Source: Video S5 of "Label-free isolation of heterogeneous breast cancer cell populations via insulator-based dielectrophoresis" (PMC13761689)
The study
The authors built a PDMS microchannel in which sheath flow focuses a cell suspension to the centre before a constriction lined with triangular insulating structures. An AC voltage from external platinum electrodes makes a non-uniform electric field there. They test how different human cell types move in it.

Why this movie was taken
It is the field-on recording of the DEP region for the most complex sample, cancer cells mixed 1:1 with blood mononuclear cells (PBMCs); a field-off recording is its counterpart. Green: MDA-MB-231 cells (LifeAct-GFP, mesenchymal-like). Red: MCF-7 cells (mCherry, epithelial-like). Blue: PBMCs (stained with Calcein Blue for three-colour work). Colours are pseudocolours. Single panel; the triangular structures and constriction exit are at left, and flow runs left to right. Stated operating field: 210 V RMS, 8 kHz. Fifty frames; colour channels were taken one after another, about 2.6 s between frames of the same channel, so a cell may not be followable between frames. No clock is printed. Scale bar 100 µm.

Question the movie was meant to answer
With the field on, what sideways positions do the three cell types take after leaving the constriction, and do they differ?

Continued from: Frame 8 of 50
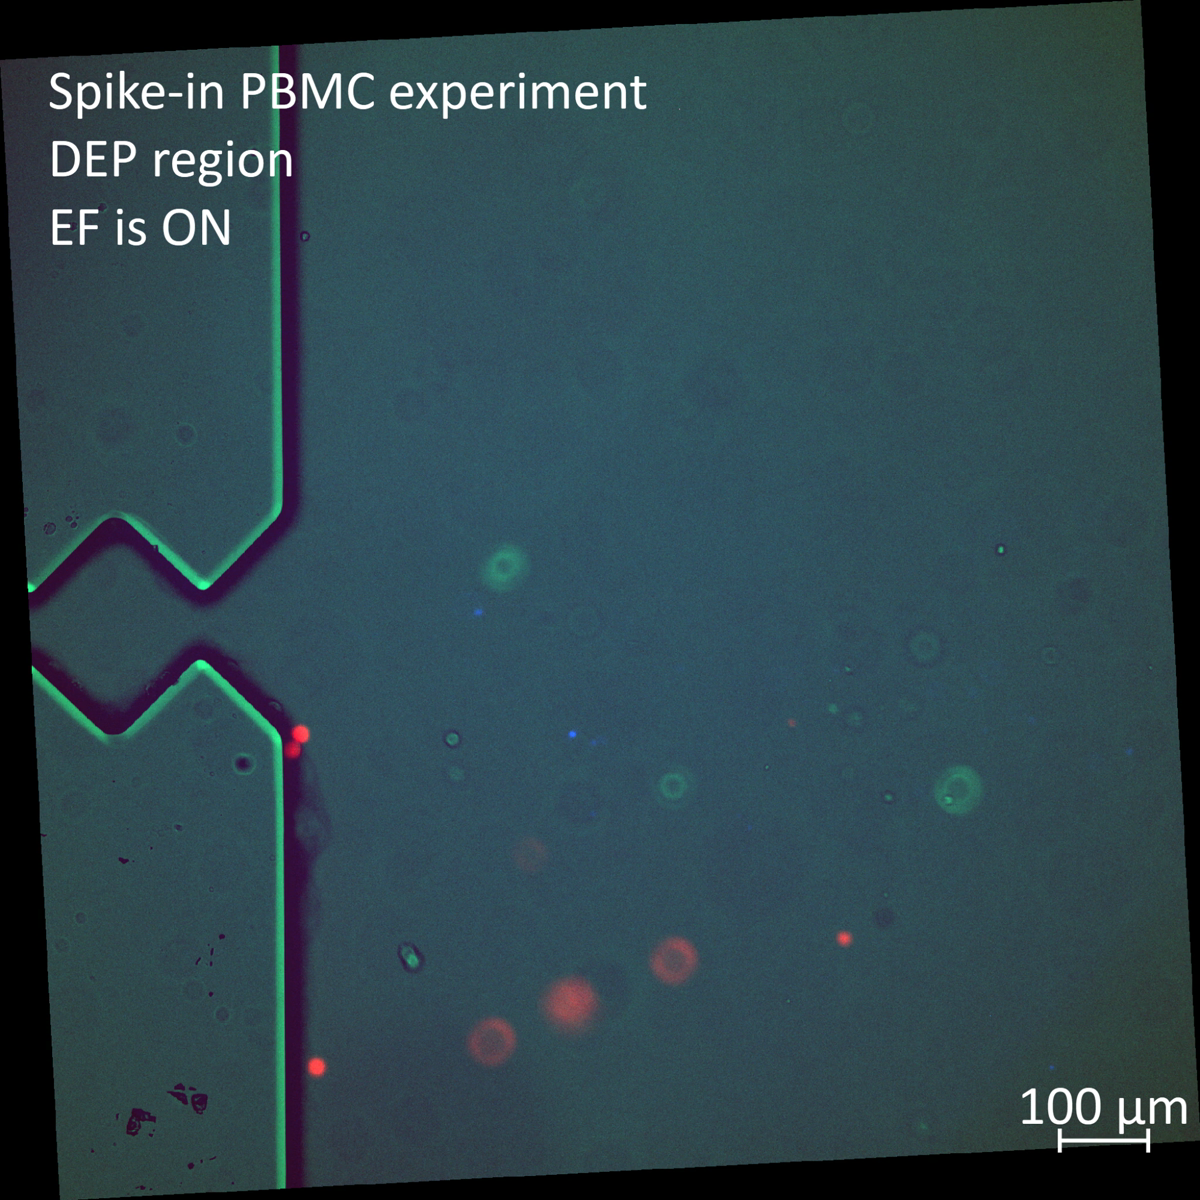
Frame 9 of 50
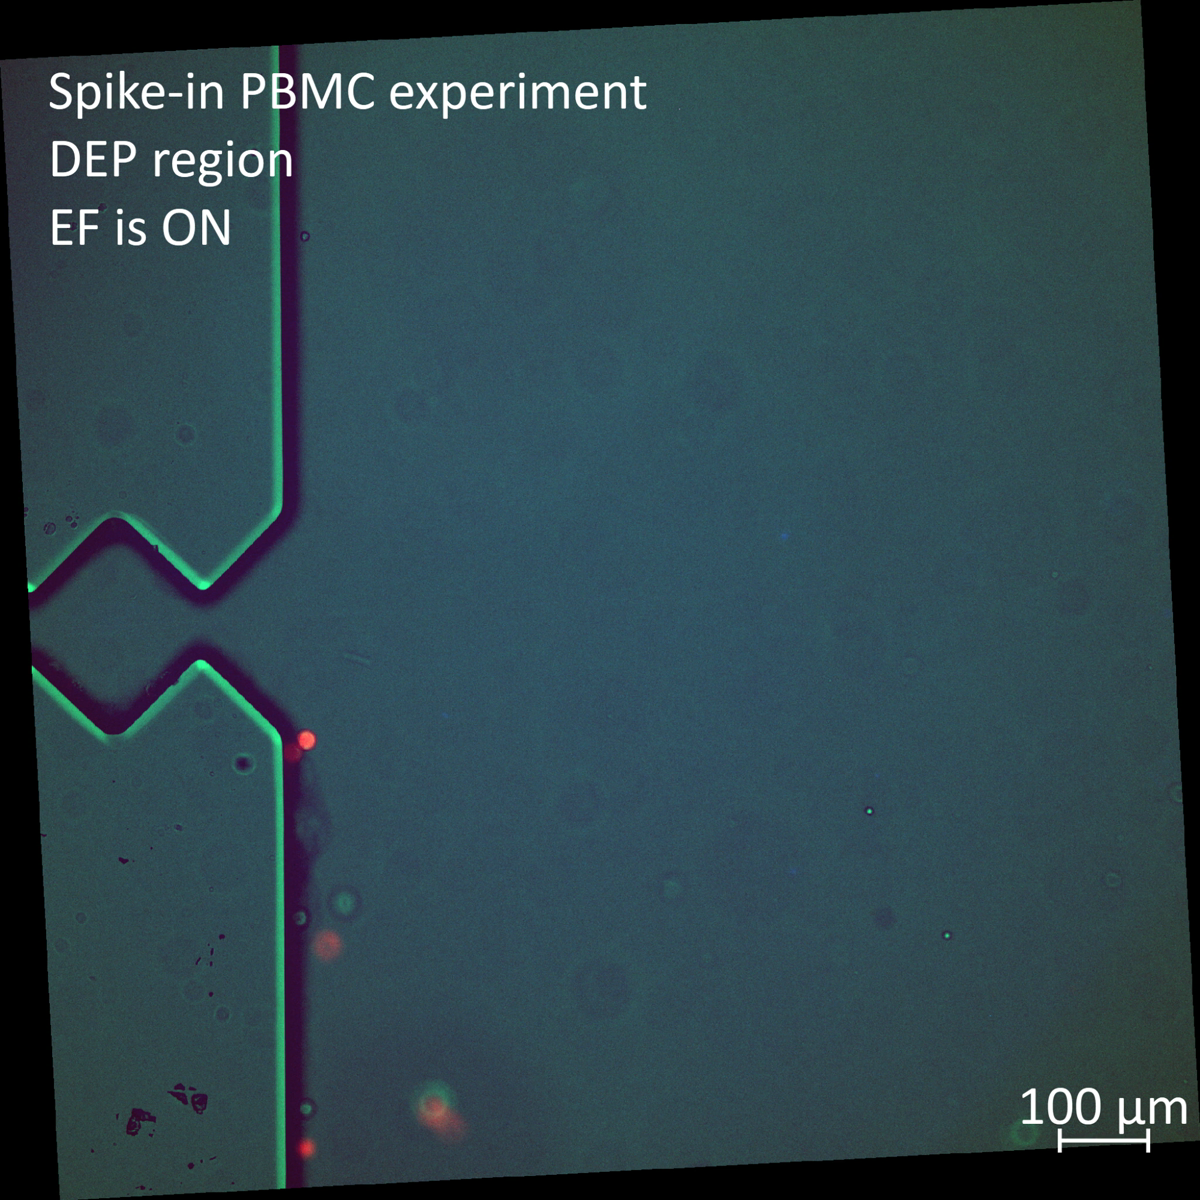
MDA-MB-231 and MCF-7 cells now share an outer path: about 525–540 µm off axis, a broad LifeAct-GFP signal far stronger than any mCherry cell gives in that channel overlaps an mCherry signal, their centres about 15 µm apart. This is a mixed pair, joined by adhesion or by attraction between field-induced dipoles, or two cells crossing at different depths. It weakens last frame's hint that MCF-7 cells alone travel so far out. Another MCF-7 cell lies near the wall at about 350 µm, beside an outline at about 305 µm that carries no net LifeAct-GFP and so is not a clear MDA-MB-231 cell. A further MCF-7 cell is against the wall about 575 µm out.

The MCF-7 pair at the outlet corner persists, strengthening the case for a pause. The outer cell, about 14 µm across, now shows a sharp outline and bright mCherry. The inner one has dimmed sharply, which fits the mCherry haze seen leaving this pair a frame earlier. Such holding could delay release and make cells leave in groups.

Few PBMCs are visible: faint signals about 100 and 270 µm out, and one about 100 µm on the opposite side. Their inner bias remains, but with weak support.

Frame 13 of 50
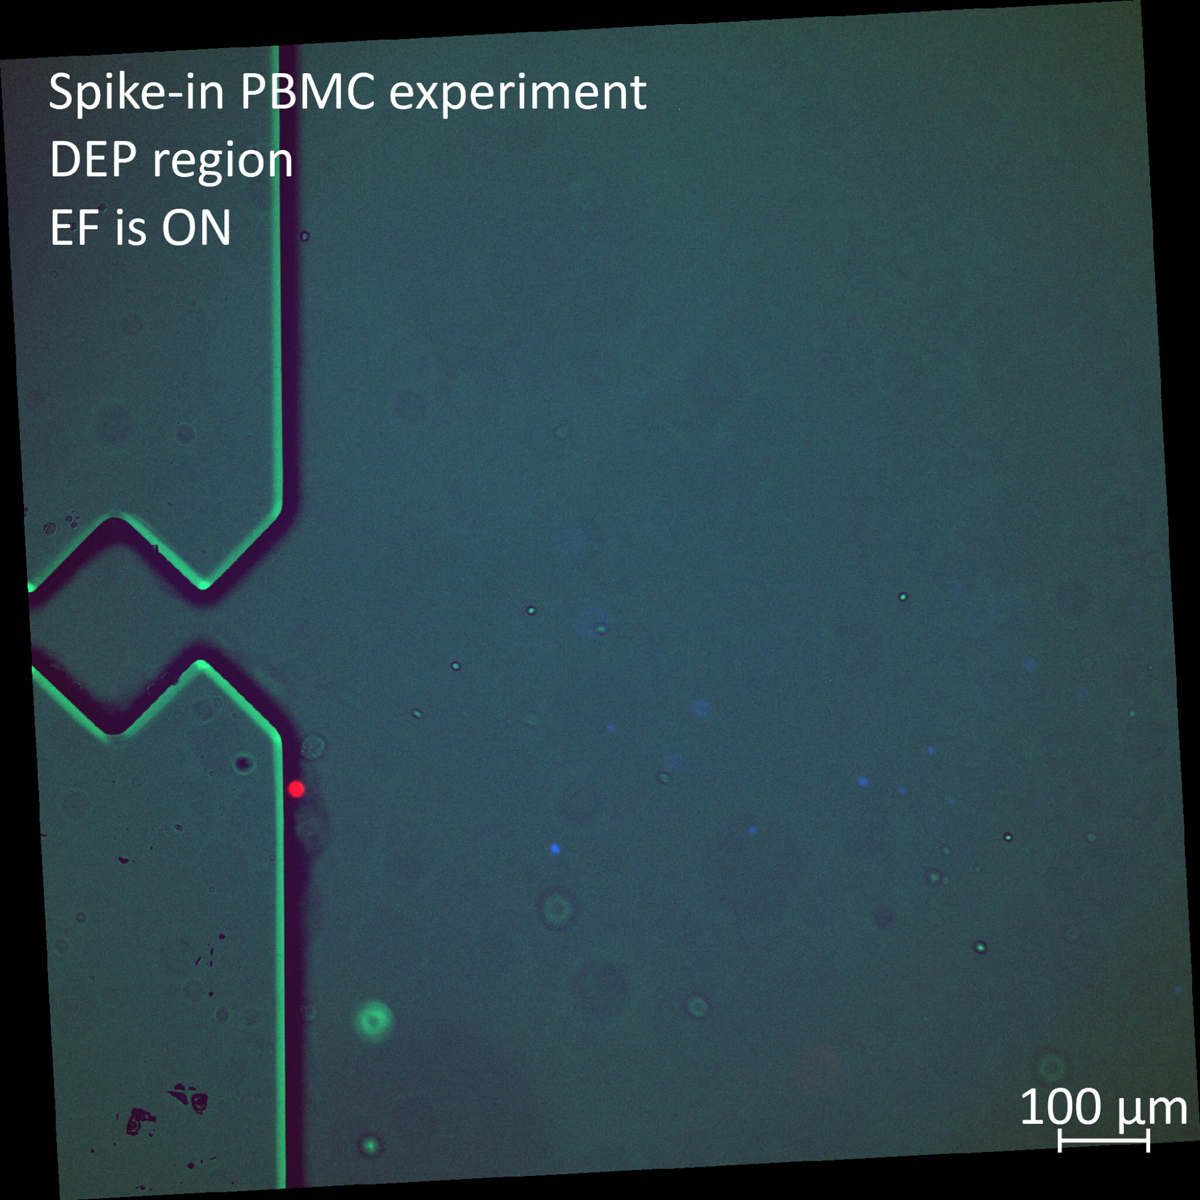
The MCF-7 cell held at the outlet corner has been permeabilised and has swollen in place. It was bright until frame 10; by frame 11 about 80% of its mCherry was gone and a stream of mCherry ran from the corner down the wall, and by frame 12 none was left. Its outline never left the spot, so it was not replaced by another cell. It grew from about 14–15 µm across in frames 9–10 to about 22 µm now, while sliding roughly 10 µm along the wall. Loss of soluble protein together with swelling is what a breached membrane and water entry would produce; bleaching is excluded because a neighbouring MCF-7 cell stayed bright. That neighbour left by frame 12. An MCF-7 cell now on the wall, about 180 µm off axis, may be that cell or a newcomer.

A richer PBMC sample strengthens the difference from the cancer cells: most lie from the axis to 250 µm out, with one faint signal near 400. MDA-MB-231 cells (clearest at about 475 µm in frame 11 and 435 µm now) and MCF-7 cells (about 430–600 µm across these frames) still overlap.

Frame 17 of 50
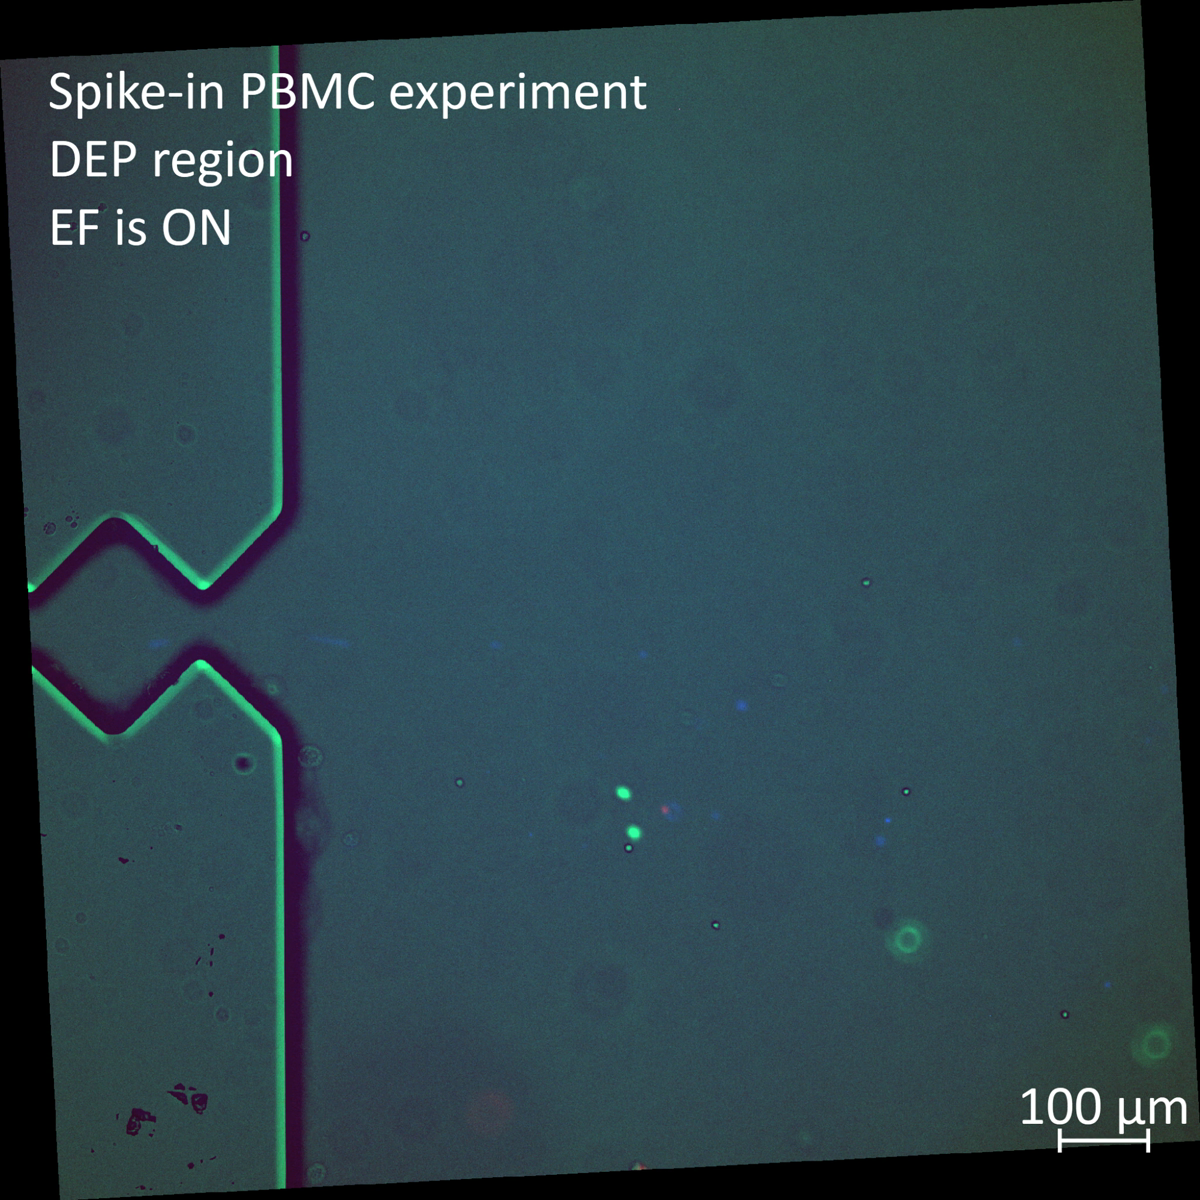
The separation now shows up inside the constriction. PBMCs appear as short streaks there and just past the exit, only about 15–20 µm off axis, so they ride the fast central flow, as all three cell types do in the field-off recording. MCF-7 cells instead met the flank of the upstream triangle in frame 15 and of the last one in frame 16. That fits stronger positive DEP on cells that are larger and, in other work, have more folded membranes (PMC3980488).

Downstream the separation is incomplete. Two compact MDA-MB-231 cells lie about 185 and 230 µm out, among PBMCs at about 205–240 µm, while one faint PBMC reaches about 395. Defocused MDA-MB-231 cells at about 345 and 460 µm, against MCF-7 signals at about 525 and 595, revive the hint that MCF-7 cells travel farther out, but numbers are small.

The permeabilised MCF-7 cell at the outlet corner has stayed throughout, still about 21–22 µm across and without mCherry, so it has come to rest about 20 µm along the wall from where it leaked and is probably adherent. A dim MCF-7 signal beside it in frames 15 and 16 is gone.

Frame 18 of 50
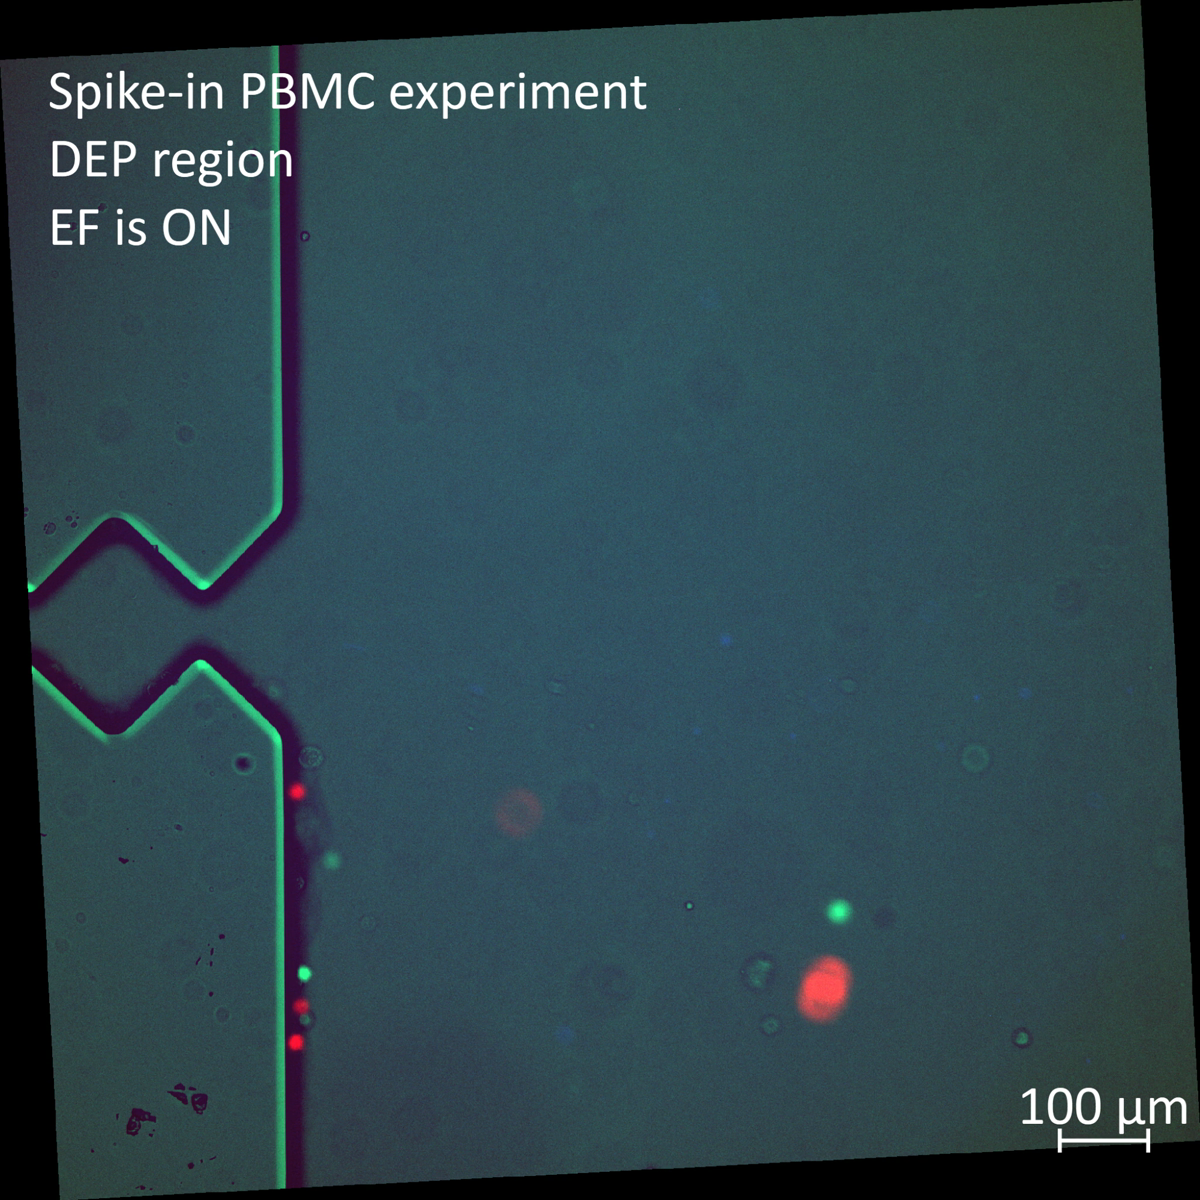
Both cancer types now come along the outlet wall as a mixed batch, which fits cells being drawn to the same tips and then released into slow flow. Compact MCF-7 cells lie against the wall about 190, 430 and 470 µm off axis. An MDA-MB-231 cell sits between them at about 390 µm, and another, slightly off the wall, at about 265 µm. At this early point the two types therefore share a path.

Farther downstream, a large two-lobed mCherry signal lies about 410 µm out, outside an MDA-MB-231 cell at about 320 µm. It is probably a defocused pair or small cluster. MCF-7 cells are known to cohere through E-cadherin, and a cluster should feel a stronger DEP force than a single cell, so clustering could explain some of their outward bias. A dim MCF-7 cell at only about 215 µm breaks any simple ranking.

The clearest PBMCs remain within about 120 µm, with fainter ones near 235 and 460 µm, so their inner bias persists with outliers.

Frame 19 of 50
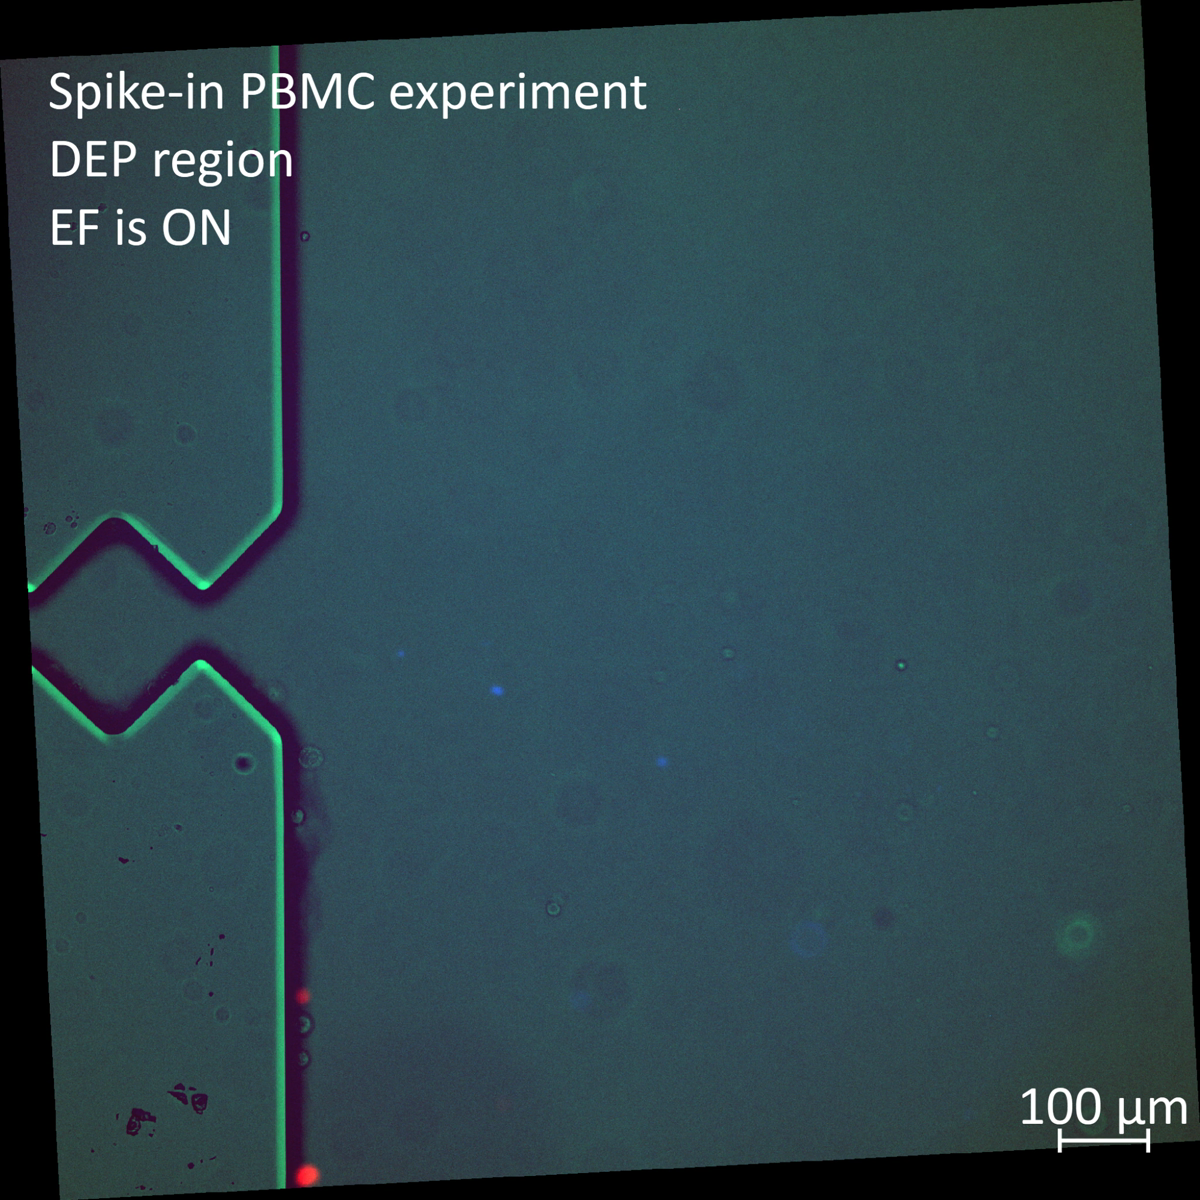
The batch of cancer cells has mostly moved on, leaving the PBMCs' own paths easier to see. Three compact PBMCs lie about 33, 73 and 153 µm off axis, farther out the farther downstream they are. These are separate cells, but the series suggests that even small cells follow streamlines bending toward the usual side. This strengthens the skewed-flow explanation: DEP may add extra displacement to the cancer cells rather than cause all of it. Two defocused PBMC signals at about 350 and 415 µm widen the overlap.

Two MCF-7 signals remain against the outlet wall, about 415 and 610 µm out; the outer one extends their lateral range. The only probable MDA-MB-231 cell, a faint defocused ring far downstream, lies about 345 µm out, level with the nearer defocused PBMC. One such cell cannot rank the cancer types.

The large two-lobed MCF-7 signal has gone, probably carried out of view, so it was not stuck. The unlabelled corner body remains, consistent with adhesion.

